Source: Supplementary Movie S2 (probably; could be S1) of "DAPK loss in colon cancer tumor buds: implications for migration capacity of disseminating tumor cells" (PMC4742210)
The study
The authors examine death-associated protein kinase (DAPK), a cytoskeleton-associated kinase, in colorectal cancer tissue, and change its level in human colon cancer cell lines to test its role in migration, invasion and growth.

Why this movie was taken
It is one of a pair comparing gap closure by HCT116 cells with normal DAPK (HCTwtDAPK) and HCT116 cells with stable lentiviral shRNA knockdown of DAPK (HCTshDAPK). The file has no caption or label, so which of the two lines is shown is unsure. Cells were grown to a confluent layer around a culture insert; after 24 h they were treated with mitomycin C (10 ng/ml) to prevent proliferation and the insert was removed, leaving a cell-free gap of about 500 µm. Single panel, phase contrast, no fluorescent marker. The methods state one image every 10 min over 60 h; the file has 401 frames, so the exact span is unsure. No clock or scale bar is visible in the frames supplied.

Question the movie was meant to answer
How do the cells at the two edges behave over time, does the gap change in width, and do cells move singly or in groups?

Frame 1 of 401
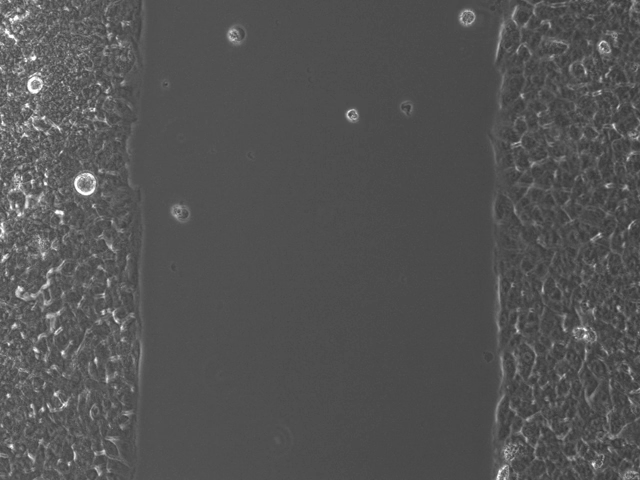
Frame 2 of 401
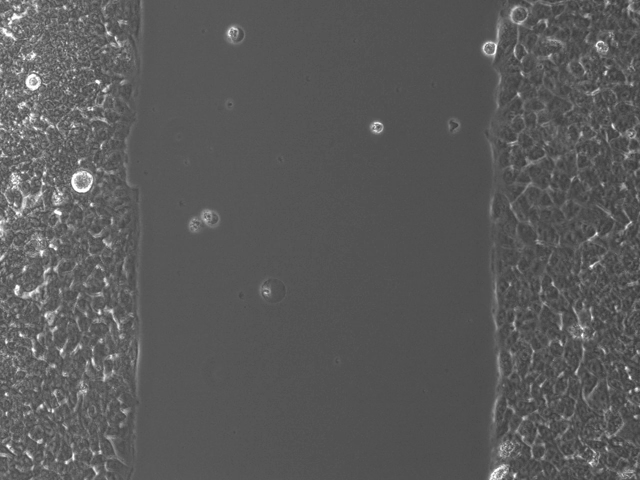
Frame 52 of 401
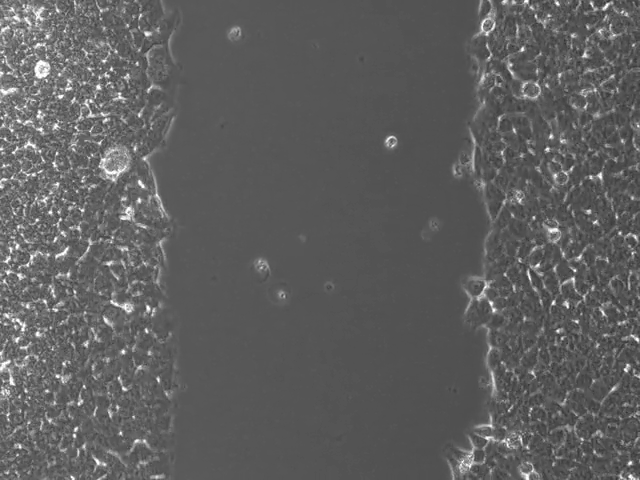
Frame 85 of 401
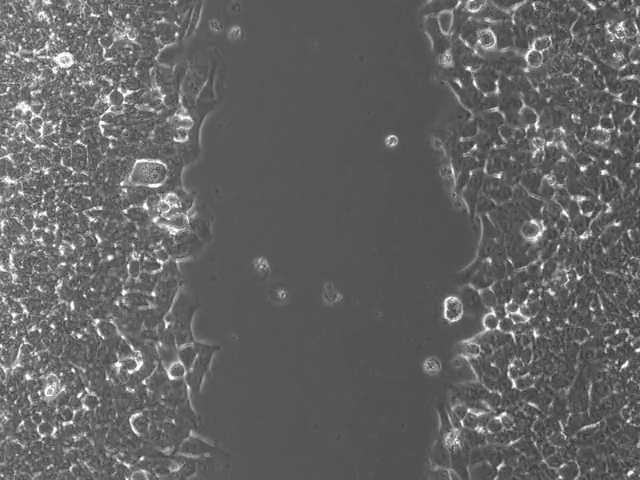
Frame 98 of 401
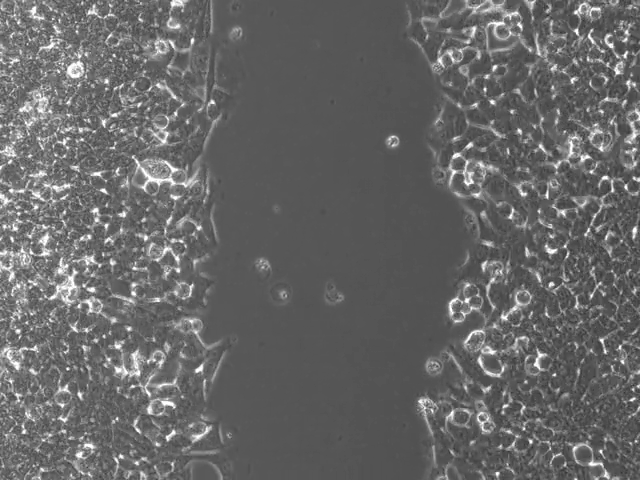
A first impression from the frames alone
An outsized cell appears to cycle several times between rounded, flat and stretched forms without an obvious division. Seen: the cell is about 30 µm across when round, scaled to the gap. It is bright and round in frames 1-12, a dim granular disc at 23, bright again at 35-46, a dim disc at 69, angular at 81-92, spherical at 115-130, spindle-like at 183-229, bright and round again at 321-366, then a dim disc at 378-389. The earlier discs at 23 and 69 were followed by recovery of the bright rim. This matters because the notes left lysis open for the disc at 378: similar states were reversible before. Inference: it may be a viable polyploid or mitomycin-arrested giant cell with cyclic loss and gain of adhesion. Focus or height changes may contribute to the dim states. Giant polyploid cells are known after DNA damage in cancer cultures.

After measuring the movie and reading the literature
Oversized cell fades and re-rounds without dividing
One unusually large, grainy cancer cell behind the wound edge lost its bright round outline once deeply and once slightly, regained it both times without visibly dividing, then faded in the last four hours of the film, so whether it survived cannot be told.

What the film cannot test comes first: it has no DNA label, viability dye or height measurement, so ploidy, survival and adhesion are unknown. It offers one cell.

In a closing wound of HCT116 colon cancer cells, that outsized granular cell sits a few cells behind the left front. Frame-by-frame sheets follow it inward with the sheet and show no division. When round it measures about 33 um across at first and about 42 um later.

Its appearance changes reversibly, but less often than first claimed. The bright halo that marks a tall, rounded cell weakens slightly at frames 22-24 and is lost deeply at 63-77, when the outline roughens and a granular disc remains; it then re-forms around an angular body. Later the cell rounds, elongates, becomes irregular, and is round again for about ten hours. From 375 the halo is lost a third time without full recovery. Thus two of three losses recovered, and a stricter rule finds only the deep one.

The weakest stretch was tested. Across 63-79 the texture carries from frame to frame as well as the surrounding layer does, in steps of 3 pixels or less, and the granular centre stays brighter than nearly all random spots. Replacement by another cell is therefore unlikely, though positions were placed by hand. Focus drift is not the cause, since debris and distant cells stay sharp. Against the reading, the cell's peak brightness in dim phases is within the range of the layer, and no second round cell could serve as control.

The best explanation is ordinary: a very large cell, loosely held in a crowded moving sheet, changes how far it spreads, perhaps with neighbours sliding across it. Mitomycin as the cause of its size is unsupported, as it is already large at frame 1. Earlier recovery does not argue strongly against lysis at the end: by frame 400 the cell cannot be told from the layer. Death or final flattening remain open.

The paired movie has one giant granular cell, larger and flat in all 101 frames sampled. The passages read in the paper mention no giant cells, though this one appears in Fig 2D. By eye, two panels of that figure look interchanged between lines and times; this was not tested numerically.

Giant non-dividing cancer cells and reversible detachment are known. The combination did not turn up in eight searches, but one unlabelled cell is an anecdote.

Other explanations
1. Neighbours crawl over or under the cell and cancel its halo. For: dense layer; bright strands cross the disc at 27-31. Against: the cell's own outline roughens at 61-66. About 20%; may act together with the main explanation. Not testable without z.
2. Two different cells, replaced at 70-76. For: the disc shrinks there, and positions were placed by hand. Against: no drop in frame-to-frame match, steps of 3 px or less, granular centre in all tested frames. About 5%.
3. Global focus drift. Against: sharpness elsewhere steady. About 2%.
4. Failed mitoses or mitotic slippage. For: rounding without division in a drug-treated culture. Against: the last rounded phase lasts about 10 h (314-374), interior stays granular, no metaphase plate seen. Not testable without DNA label. About 5%.
5. Dying cell or debris from the start. Against: takes angular and spindle shapes and re-rounds over more than 60 h. About 3%. Death at 375-401 alone: about even odds.

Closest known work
Nearest opened: PMC8124513 (passages read): time-lapse of SW620 colon and C33a cells showing spontaneous detachment around division and sudden reattachment. Same: reversible loss of adhesion in carcinoma lines. Differs: ordinary-size cells, tied to division. Left as new: only that one giant cell did something similar in a wounded HCT116 layer, without visible division; detachment itself was not shown.
PMC9368617 (passages read): drug-treated MCF-7, with reference to HCT116, forming flattened giant polyploid cells that rarely bud; warns that time-lapse cannot tell whether a small cell is under, above or inside a giant one. No round-flat cycling in passages read.
PMC5177773 (passages read): paclitaxel-induced giant cells endoreplicate and bud; nuclear cycle labelled.
PMC6199859 (passages read): flattened, non-dividing polyploid giant A549 cells in time-lapse.
PMC8334289 (passages read): irradiated giant cells followed to death or budding.
PMC8523995, PMC10355212, PMC12374962 (openings only): induced polyploid giant HCT116 cells. PMC8496789 (opening only): zebrafish epidermal cells that round up are reintegrated.

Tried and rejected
Global defocus, stage movement and repeated frames as causes: rejected. Replacement by another cell at 63-79: tested, not supported. Area over the whole movie: threshold fails when the rim is broken. Round bright neighbour as control: tracker jumped. Rim-profile thresholds of 70 or more: count ordinary shape changes as losses. Division at 109-137, suggested by a second large cell below: a clear area opens below the giant from about 98 and a smooth cell appears there at 119-137, with no cleavage of the granular cell. Numerical matching of Fig 2D: not possible.

